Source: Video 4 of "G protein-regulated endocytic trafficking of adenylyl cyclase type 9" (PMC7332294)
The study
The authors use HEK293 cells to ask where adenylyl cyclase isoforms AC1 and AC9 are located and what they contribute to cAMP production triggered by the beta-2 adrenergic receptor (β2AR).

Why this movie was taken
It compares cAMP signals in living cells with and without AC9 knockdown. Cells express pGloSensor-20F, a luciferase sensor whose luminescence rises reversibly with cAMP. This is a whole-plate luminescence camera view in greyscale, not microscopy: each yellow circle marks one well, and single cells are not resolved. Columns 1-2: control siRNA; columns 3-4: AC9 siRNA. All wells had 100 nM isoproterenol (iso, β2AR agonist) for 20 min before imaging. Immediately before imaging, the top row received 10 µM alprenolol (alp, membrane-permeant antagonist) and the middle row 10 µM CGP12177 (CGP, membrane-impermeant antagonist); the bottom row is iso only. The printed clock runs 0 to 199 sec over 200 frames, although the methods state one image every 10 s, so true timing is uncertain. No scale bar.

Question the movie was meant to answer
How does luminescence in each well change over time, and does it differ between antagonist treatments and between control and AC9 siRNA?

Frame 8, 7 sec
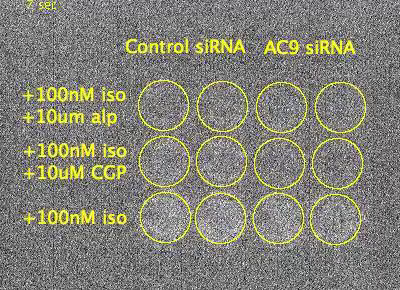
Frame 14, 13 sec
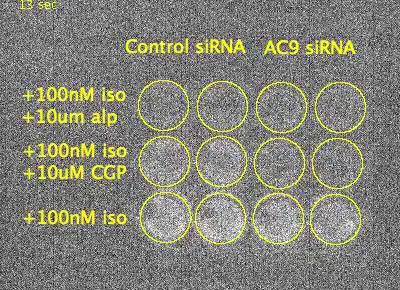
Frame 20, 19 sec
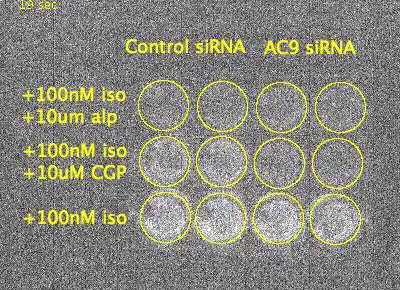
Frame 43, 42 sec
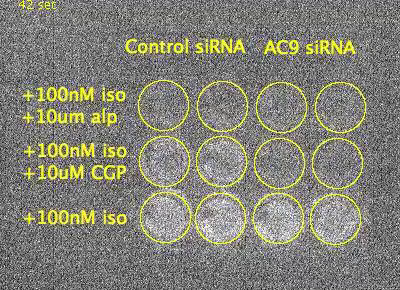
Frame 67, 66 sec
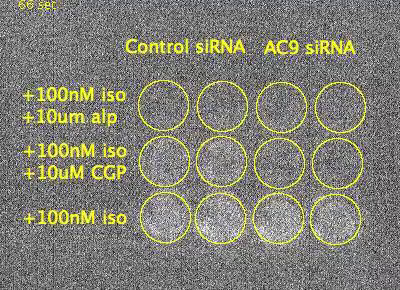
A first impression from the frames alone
AC9 loss removes the CGP-resistant signal but barely changes the total response: the two pools do not add up. Seen: near the peak, control CGP wells sit at about two-thirds of iso-only light, while both AC9-depleted CGP wells stay at or just above the alprenolol level. The AC9-depleted iso-only wells nevertheless come within about 10% of control. Known: CGP12177 is membrane-impermeant and should spare internal receptors. Inference: if surface and internal cAMP simply summed, losing the internal part should cut iso-only light far more than it did. Possible causes are surface cyclases compensating when surface receptors are free, sensor or camera saturation hiding the loss, or AC9 being limiting only when surface signalling is blocked. The AC9-dependent route would then be conditional rather than a fixed share. The main result is what the experiment was designed to show; the missing additivity is the part that is not explained.

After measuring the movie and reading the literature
AC9 loss mostly hits the CGP-resistant cAMP signal
On one plate with two wells per condition, removing the cAMP-making enzyme AC9 wiped out most of the signal that survives a surface-only blocker but hardly dimmed the unblocked response; in the paper's four pooled experiments the two losses agree within error, so a failure to add up is not established.

AC9 is one of several enzymes that make cAMP when the beta-2 adrenergic receptor is stimulated. The first reader noticed that AC9 knockdown abolishes the light surviving the surface-only blocker CGP12177 but hardly dims agonist-only wells, and inferred that the two pools do not add up. That inference cannot be settled here: it needs calibrated cAMP and lower agonist doses, and the movie is one plate with two wells per condition.

The observation is real on that plate. At the peak, control CGP wells stand at 64-68% of control agonist-only wells, AC9-depleted CGP wells at 30-37%, near alprenolol, and AC9-depleted agonist-only wells at 93-94%. The CGP loss exceeds the agonist-only loss by 15.4 +/- 4.8 grey levels, and in 16 of 16 single-well combinations, drawn from 8 wells. Against this, the losses are equal early in the rise (7.2 and 6.2), swapping labels gives p = 0.28 with little power, and the agonist-only loss moves from about 7% to negative with the baseline.

The paper plots this experiment. Supplementary traces 1G-H resemble the movie, though my alprenolol and AC9 CGP values are lower. In Figure 6C, with four experiments, knockdown costs about 13 +/- 7 points with agonist alone and 20 +/- 7.5 with CGP, read by eye. These are not distinguishable, although they lean the same way as the movie. Another panel shows a significant drop from about 87 to 71 with agonist alone. Overexpressed AC9 adds about 36 points without CGP and 40 with it, as addition predicts, but in cells lacking AC3 and AC6.

I favour the ordinary account: AC9 supplies a small share of total cAMP, mostly the CGP-resistant share, and this plate showed a small agonist-only loss. Sensor saturation may contribute: one simple ceiling reconciles the losses through the rise and peak but fails in the decay. Compensation by other cyclases is untested.

The gap itself may not be purely endosomal. The legend says 20 minutes of agonist came before imaging, yet all wells begin near baseline and climb together, and alprenolol wells still reach about a third of maximum. Antagonist kinetics alter peak GloSensor responses in HEK293 cells. Videos 2 and 3, one cell each, do show CGP sparing and alprenolol slowly reversing endosomal receptor activation.

The paper already states that AC9 is minor overall yet necessary for the endosomal part, and later neuronal work finds endosomal AC9 affecting kinase activity without detectably changing global cAMP. Only a formal additivity test is left.

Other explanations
1. Sensor saturation hides the iso loss (0.2 as main cause). Tested with a simple saturating curve. For: one ceiling, at about 75% occupancy in control iso wells, makes both losses similar through the rise and peak (8.7/10.1, 19.0/21.7, 32.6/34.3, 49.4/49.4 by construction). Iso reaches about 87% of the forskolin response. Against: the same ceiling fails after the peak (40-50: 37.7 vs 13.9; 60-70: 21.5 vs 11.1). Noise there is not propagated. Camera clipping is slight.

2. Surface cyclases compensate, or AC9 limits only under surface block (0.1). For: peak and decay values on this plate. Against: Fig 6E increments; Fig 6C losses not distinguishable. No direct test.

3. The CGP-resistant light is partly a drug-timing effect, not purely endosomal (0.25 as a contributor, not exclusive). For: wells described as 20 min pre-incubated begin near baseline and rise together (half-rise 8.4-10.6 frames), like the acute response in supp 1C. Alprenolol wells still reach 25-33%. Peak GloSensor height under beta-2 antagonists tracks their dissociation in HEK293 cells. Against: the gap remains after AC1 knockdown (Fig 6D) and CGP spares endosomal Nb80. Timing alone does not explain AC9 dependence.

4. Well differences or pipetting in the two AC9 CGP wells (0.1 for the CGP effect). For: two wells; no forskolin reference shown. Against: gap loss in Fig 6C, n=4.

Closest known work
Nearest: PMC7332294 (source, opened). Same experiment, both halves plotted; what is left is only the explicit comparison of the two losses, which its pooled bars do not resolve.

PMC11436756 (opened): in striatal neurons AC9 overexpression does not detectably raise global cAMP but raises PKA activity; disrupting AC9's endosomal targeting leaves global cAMP unchanged, and the authors infer a small endosomal fraction. Same: AC9 local effect out of proportion to total cAMP. Differs: overexpression, dopamine, no CGP.

PMC10952559 (opened): endogenous beta-2 GloSensor in HEK293; antagonist kinetics shape peak height. No AC9, and antagonists pre-incubated.

PMC9873982 (opened): wild-type AC9 overexpression gives no reliably discernible iso-induced GloSensor response. No location test.

PMC12262454: only a 1,711-character record, no match. PMC5514062 (abstract only): AC9 loss removes under 3% of heart AC activity but eliminates Yotiao-associated activity.

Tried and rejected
- 8-bit clipping: at most 3.3% of pixels.
- Light spill between wells: fitted approximately; pattern remains. It over-corrects late alprenolol wells to negative values, so late bleed-corrected percentages were not used.
- Background choice: moves the iso loss between about +7% and -5%, never the CGP loss.
- Brighter sensor in AC9 wells: needs about 1.8-fold; alprenolol ratio 1.04.
- Time shift: about 1 frame, too little.
- Single saturating curve: not fully rejected; fits the rise, fails the decay.
- Literature searches found no additivity test of surface and endosomal beta-2 cAMP under AC knockdown.

